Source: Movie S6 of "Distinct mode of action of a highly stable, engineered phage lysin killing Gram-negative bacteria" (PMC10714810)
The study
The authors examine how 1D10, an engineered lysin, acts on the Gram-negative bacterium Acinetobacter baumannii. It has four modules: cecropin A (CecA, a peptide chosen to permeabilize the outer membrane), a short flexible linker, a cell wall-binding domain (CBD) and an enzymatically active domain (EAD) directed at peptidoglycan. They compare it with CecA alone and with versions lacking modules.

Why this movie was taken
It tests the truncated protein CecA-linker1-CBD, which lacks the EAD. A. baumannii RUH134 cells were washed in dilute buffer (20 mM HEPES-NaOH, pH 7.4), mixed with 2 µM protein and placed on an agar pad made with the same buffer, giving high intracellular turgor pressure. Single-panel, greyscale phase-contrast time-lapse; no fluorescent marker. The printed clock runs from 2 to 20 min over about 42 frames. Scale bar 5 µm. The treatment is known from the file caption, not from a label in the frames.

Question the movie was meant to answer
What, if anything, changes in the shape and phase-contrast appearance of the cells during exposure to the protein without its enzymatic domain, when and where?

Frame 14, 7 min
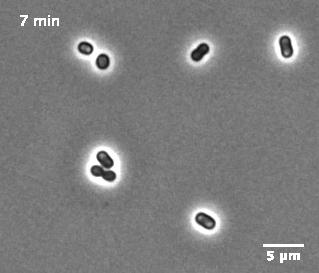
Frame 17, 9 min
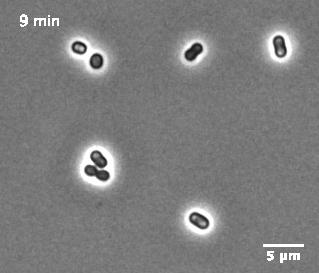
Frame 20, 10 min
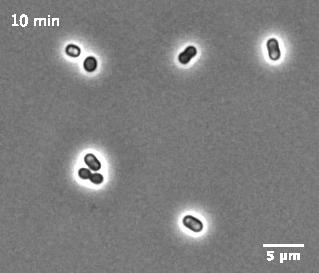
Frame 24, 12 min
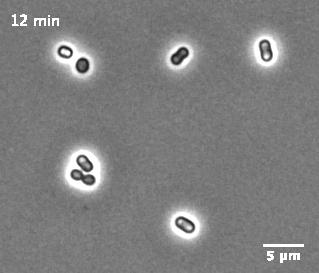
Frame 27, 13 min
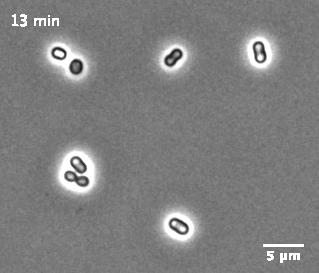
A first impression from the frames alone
Paling cells overshoot to brighter than agar while their halos strengthen, which simple loss of contents does not predict. Seen: interiors pass the agar grey and go to near white, while the surrounding halos look wider and brighter at 15-20 min than at 2 min. The halo gain seems to follow each cell's own paling: the rounder cell, which stays dark, keeps a weaker halo than its white neighbour. Established: in positive phase contrast, a cell losing refractive mass should approach the background and its halo should weaken. Inference: some other process may contribute. Candidates are a change in cell height or axial position on the pad, condensation of remaining material at the envelope that produces a strong rim, or (less likely for so thin a cell) a rise in phase delay large enough to invert contrast. Slow focus drift and halo saturation could mimic part of this, but drift alone should affect cells more equally. If confirmed, 'leakage' is an incomplete reading of the movie's main phenomenon.

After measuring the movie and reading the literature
Peptide-treated bacteria brighten as if optically denser
In all 11 tracked cells exposed to two cecropin fusion proteins in dilute buffer, the dark bacteria turned brighter than the agar while their halos strengthened, which fits a cell becoming optically denser better than one simply leaking away, though focus was never controlled and density was not measured.

Focus was never controlled and density never measured here, so the cause below is inferred. What is seen is firm: in 5 of 5 tracked objects the interior passes the grey of the agar while the halo strengthens. The isolated rod goes from 30 to 253 in its core and from 162 to 185 in its outer halo, against an agar grey near 120. Crossing times range from frame 15 to 28, and outlines shrink by 9-15%. The rounder cell, offered as a dark control, is only late.

The first reader was right that leakage alone does not predict this, but set aside the best-fitting cause. These cells are roughly 1.4 um thick, and with an absorbing phase ring contrast can invert at plausible phase delays. In simulation, losing material weakened the halo and never made the core brighter than agar; moving material to the envelope did not either. Defocus of 1 um did raise the outer halo and reduce apparent size, so those two readings cannot exclude it, but it lowered the near halo, which rises in all five objects, and left the core dark. Only raised phase delay gave bright core, dark rim and stronger halo together. Yet the measured shrinkage, at constant mass, is too small to produce the observed brightness. That shortfall is unexplained and may lie in the assumed optics.

Counting across movies, lasting overshoot occurs in 11 of 11 tracked objects with the two fusion proteins in dilute buffer (S6, S1, S2). In serum, the same truncated protein gives a brief overshoot in 2 of 2, then core and halo fall back; refocusing could do that too. CecA alone does not follow: 0 of 2 exceed agar in S3, with almost flat halos despite shrinkage, and 0 of 1 in S5, where the near halo falls. I therefore limit the claim to the fusion proteins in dilute buffer and put it at about 50%, with focus at about 22%.

The paper shows these images (Fig. 2E) and calls them a change in phase contrast, read as redistribution of content; I saw no measurement and no mention of densification. The Fig. S2 plot was read only through its legend. The nearest known result, which I opened, is that melittin shrinks E. coli and raises its refractive index despite leakage. New here are the species, the cecropin fusion and the reversal in serum, so I score a new case of a known kind. Mass gain by absorbed protein stays possible at 0.1; a rough supply estimate speaks against it.

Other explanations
1. Focus or axial shift, alone or contributing (about 22%). For: no z-stack; simulated 1 um defocus also raises the outer halo (tail 1.25 to 1.33-1.34) and reduces apparent area, so those two readings do not exclude it; the S6 speck deepens (111.7 on 123 to 98.4 on 114); the bright S1 particle fluctuates (peak 132-222). Against: simulated defocus to 1.5 um lowers the near halo (1.55 to 1.10-1.44) while all 5 S6 objects gain it, and keeps the core at or below 0.65; onset differs by 13 frames between cells; background grain is constant; an S1 dark speck changes little (0.79 to 0.73).
2. Net mass gain by bound protein (about 10%): see novel case.
3. Simple leakage as the optical driver (about 8%). For: the paper describes local release from 1D10 cells. Against: simulated loss always weakens halo (1.25 to 1.16, 1.11, 1.05) and the core stays below agar. Solute leakage may still accompany condensation.
4. Redistribution to the envelope at constant mass (about 7%). For: dark rim; the authors' wording. Against: simulated core at most 0.38, halo unchanged, outline larger.
5. Display scaling or clipping (about 3%). Against: stable background, staggered onset. For: bright end is clipped, and display ranges differ between movies.

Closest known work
Nearest, PMC10460844 (opened): tomography of E. coli with melittin or peptoid 29 shows reduced volume and raised mean refractive index (inside 1.380-1.390) despite leakage; buforin-II lowers index. Same: membrane-active agent, shrinkage, optically denser cell. Left as new: A. baumannii, a cecropin fusion, the phase-contrast inversion with halo gain, and its reversal in serum.
PMC6338858 (opened): LL-37 in E. coli; length shrinks, about 90 mM peptide accumulates, cytoplasm rigidifies. Phase contrast used there for length and outline.
PMC8055701 (opened): antibiotic-induced condensation with phase-light regions and volume loss; regional, over hours of treatment.
PMC5711933 (opened at keywords): biomass flocculation by peptides and peptoids.
PMC8151141 (opened): bacterial index rises on photosensitizer uptake.
PMC11905058 (not opened): tomography of leech peptides.

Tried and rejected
- First simulation had the wrong ring sign (bright contrast); discarded and redone.
- Rounder cell as negative control: rejected, it also pales and its halo overlaps its neighbour's.
- Bright S1 particle as focus marker: fluctuates too much to support or exclude focus drift.
- Outer halo and apparent area as focus tests: rejected, simulated 1 um defocus changes both in the observed direction; near halo, core and rim are the useful ones.
- Cluster cells: segmentation merges or fails; no numbers used.
- S5: background moves 147 to 200 and the printout was cut after one track; not used in favour of the claim.
- Search for inverted or phase-bright A. baumannii under peptide: no direct match.

